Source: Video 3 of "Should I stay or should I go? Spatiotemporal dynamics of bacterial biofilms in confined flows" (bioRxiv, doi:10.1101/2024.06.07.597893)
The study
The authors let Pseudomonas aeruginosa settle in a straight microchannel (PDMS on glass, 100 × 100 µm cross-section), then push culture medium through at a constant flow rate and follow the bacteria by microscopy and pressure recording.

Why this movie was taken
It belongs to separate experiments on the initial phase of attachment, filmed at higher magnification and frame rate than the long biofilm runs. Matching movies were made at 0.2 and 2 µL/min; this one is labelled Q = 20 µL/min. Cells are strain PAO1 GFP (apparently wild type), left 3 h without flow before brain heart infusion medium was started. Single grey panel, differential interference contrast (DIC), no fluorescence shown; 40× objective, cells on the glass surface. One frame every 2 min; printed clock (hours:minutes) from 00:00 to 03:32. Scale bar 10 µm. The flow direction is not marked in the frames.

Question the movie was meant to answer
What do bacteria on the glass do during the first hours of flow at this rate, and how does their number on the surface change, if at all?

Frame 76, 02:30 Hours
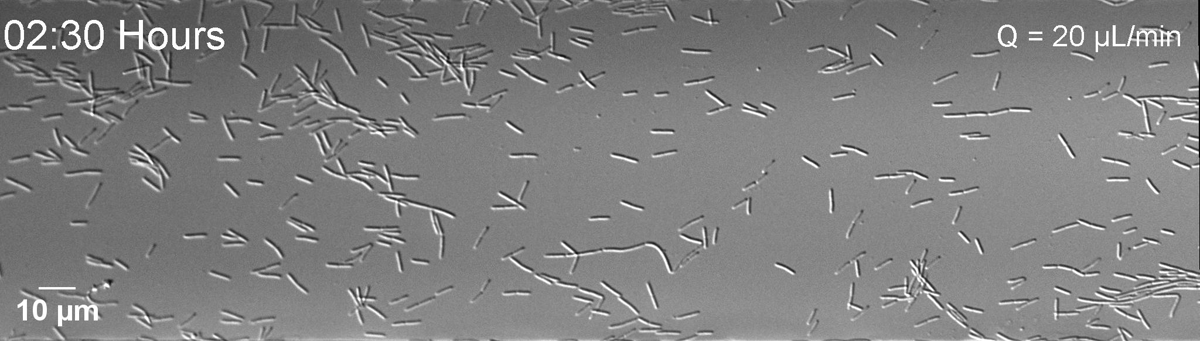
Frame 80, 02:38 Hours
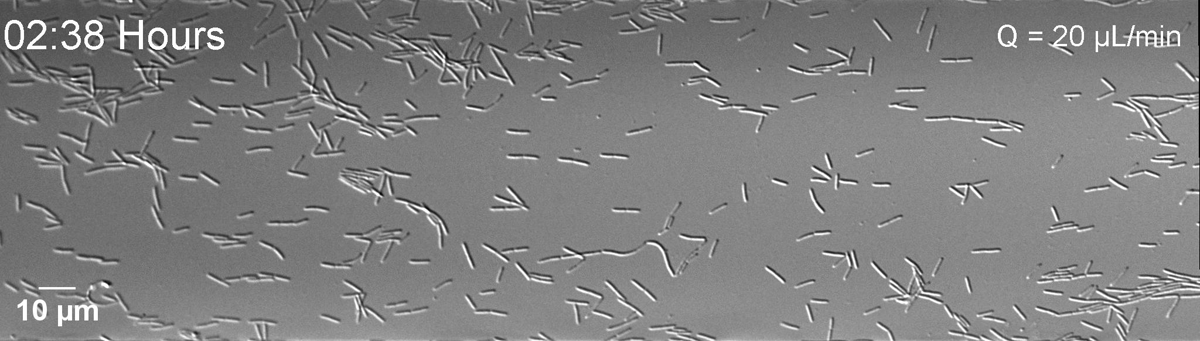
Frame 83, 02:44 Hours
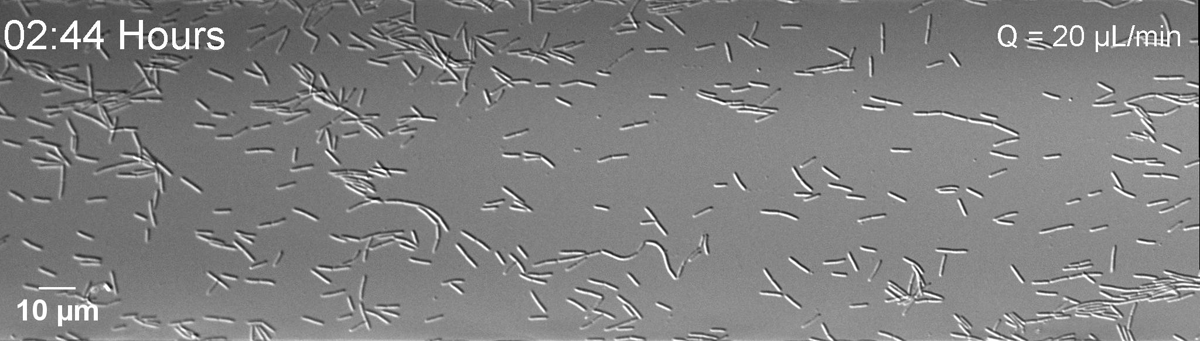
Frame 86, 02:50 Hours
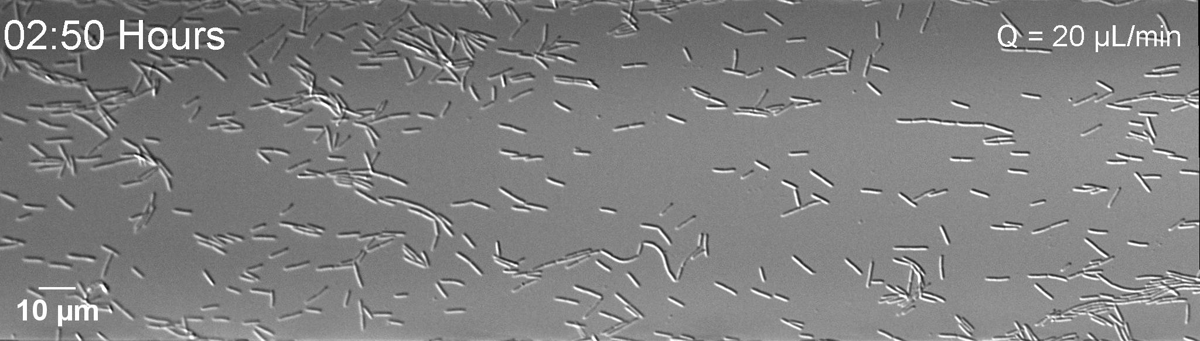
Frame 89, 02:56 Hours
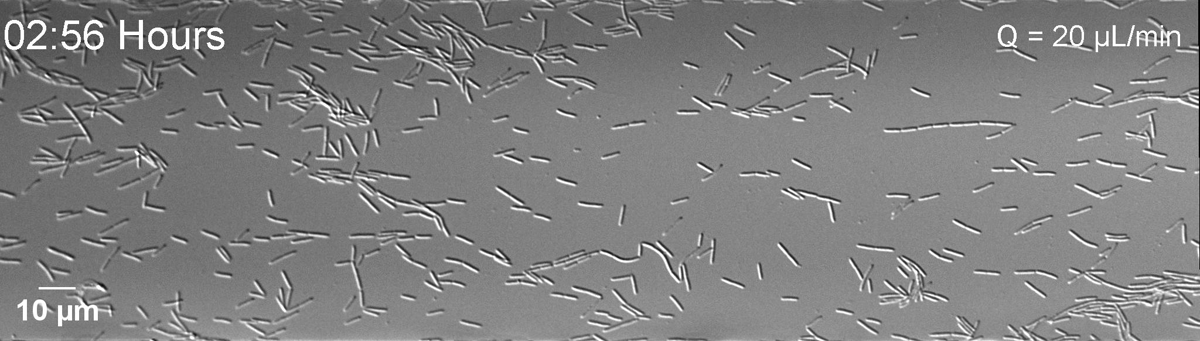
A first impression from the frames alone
Apparently wild-type cells form a long, flexible chain that stays joined through more than one mass doubling under strong flow. Most end-to-end contacts here break within minutes. This string instead keeps its members for over an hour, lengthens with a doubling time close to that of single rods (about 49 min), and flexes and straightens at its joints without breaking. Growth from within explains this better than recruitment. Notes cite other work in which Psl-joined daughters form chains in pslG mutants but not where pslG is intact, so a chain in PAO1 GFP is unexplained. It could be a rare lineage with failed daughter separation, a local matrix effect, a medium effect or a spontaneous mutant. The persistence and bending are seen; the molecular cause is a guess.

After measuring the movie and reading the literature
One bacterial string grows without letting go
In one movie of fast flow, a single string of Pseudomonas cells grew by division of its own members and kept all 7 of its joints for 20 to 58 minutes, while 18 of 20 ordinary sister pairs in the same field parted within 12 minutes.

This is one string in one movie, and what holds it together cannot be tested here: DIC shows neither septa nor polymer, the strain was not sequenced, and no drug-free run exists. Within those limits the observation holds.

At frame 73 the string has four rods and is 76 px long; at frame 93 it has eight and is 138 px; at frame 107 it is 205 px. All 4 rods divide at their midpoints, and all 7 joints are still present at frame 99, after at least 58 min for three, 30 min for two and 20 min for two. By eye it can be followed back to two predivisional rods end to end at frame 52. Length then grows 4.8-fold in 110 min, doubling every 48.7 min with 2% scatter. Isolated rods have a median of 56 min (IQR 52-69), somewhat slower.

Is that unusual? I drew isolated jointed pairs at random and followed them by eye. In this movie 18 of 20 scorable pairs parted within 12 min and 2 were unparted at 16-18 min; in the 2 uL/min movie 9 of 9 parted. An automatic tracker gave a weaker result, 74% unsplit at 10 min, but 433 of 501 tracks ended lost or merged.

The string folds into a V at frames 59-60 and bends about 65 degrees at 104, then straightens, so the joints behave as flexible tethers. Most rods that touch it leave, but from frame 100 several stay along its right end, so joint counts there are unsafe. The weakest step is frames 59-61, where the pair unfolds amid other rods between 2-min frames.

No lasting string was found at 0.2 or 2 uL/min (0 of 2 movies), with one field each and a detector that fails in clusters. A flow effect is not shown.

The paper does not mention chains, and Figure 4 gives counts only. Methods state 300 ug/mL ampicillin in the medium, a possible contributor, though ordinary pairs parted in the same medium.

The nearest known result is the Psl-joined chain of pslG mutants, not observed where pslG is intact. What is left as new is one case in a nominal wild type. Drug, mutation, local matrix and a correlated chance lineage stay open. Membrane and Psl staining, a run without ampicillin, and counts in the authors' eight fields per flow rate would decide.

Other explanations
1) Recruitment of unrelated rods: against, midpoint-only new joints and 2% residuals (one of 8 rods gained or lost would give about 12%). For, rods stay alongside the right end at frames 100-107, and the frames 59-61 rearrangement is unresolved. About 5% for frames 70-99; about 25% for founding.
2) One undivided filament: against, contrast dips to about 35-55% at the older joints and kinks at joints; closed septa unproven. About 10%. A smooth, sparsely jointed filament exists elsewhere in the field.
3) Ampicillin, 300 ug/mL in the medium: could disturb wall division; against, it was present at all three flow rates, and 18 of 20 pairs here and 9 of 9 at 2 uL/min parted; the beta-lactam paper opened shows filaments without septa. About 20% as contributor.
4) Spontaneous separation or pslG-type mutant lineage: untested, about 20%.
5) Chance tail of ordinary separation: now less likely, as all 7 joints persisted, but 2 of 20 pairs were unparted at 16-18 min and joints within one lineage are not independent. About 15%.
Causes overlap.

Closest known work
Nearest: PMC9075953 (opened). PAO1 pslG deletions form growing chains in flow cells, most often 4 cells, joined by Psl; bending can break them; added PslG separates them. Same: growth by division, visible joints, flexible chain on glass. Different: not observed with pslG intact, whereas this is a nominal wild type; there about 50% of cells at late times, here one clear string; this one bends without breaking up to frame 107. Left as new: one documented case in a nominal wild type, cause unknown.
PMC10382557 (opened): PAO1 aggregates in exponential liquid culture, Psl-mediated, growing by collision and clonal growth; suspended clumps, not linear chains in the passages read.
PMC7827458 (opened): sub-inhibitory aztreonam gives filaments apparently without septa; this string has joints.
PMC10833521 (not opened, abstract only): clonal lengthwise striations in mature biofilms.

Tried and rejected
My earlier statement that all touching rods leave within minutes is withdrawn: those at frames 79-83, 85 and 94-98 left, one at 61-65 stayed about 8 min, and rods at the right end from frame 100 were still there at 107.
Automatic separation times: mostly censored, so replaced by following pairs by eye.
Idea that an isolated rod (frames 57-60, x about 990) founded the left half: less consistent with lengths, not excluded.
Lower-left object as second chain: mainly a smooth filament. Lower-right strings: unresolved bundles.
Counting strings by flow rate: long detections in all three movies, many from bundles or edges, so only run length was used.
Search for flapping rods to find flow direction: returned mostly labels and edges.

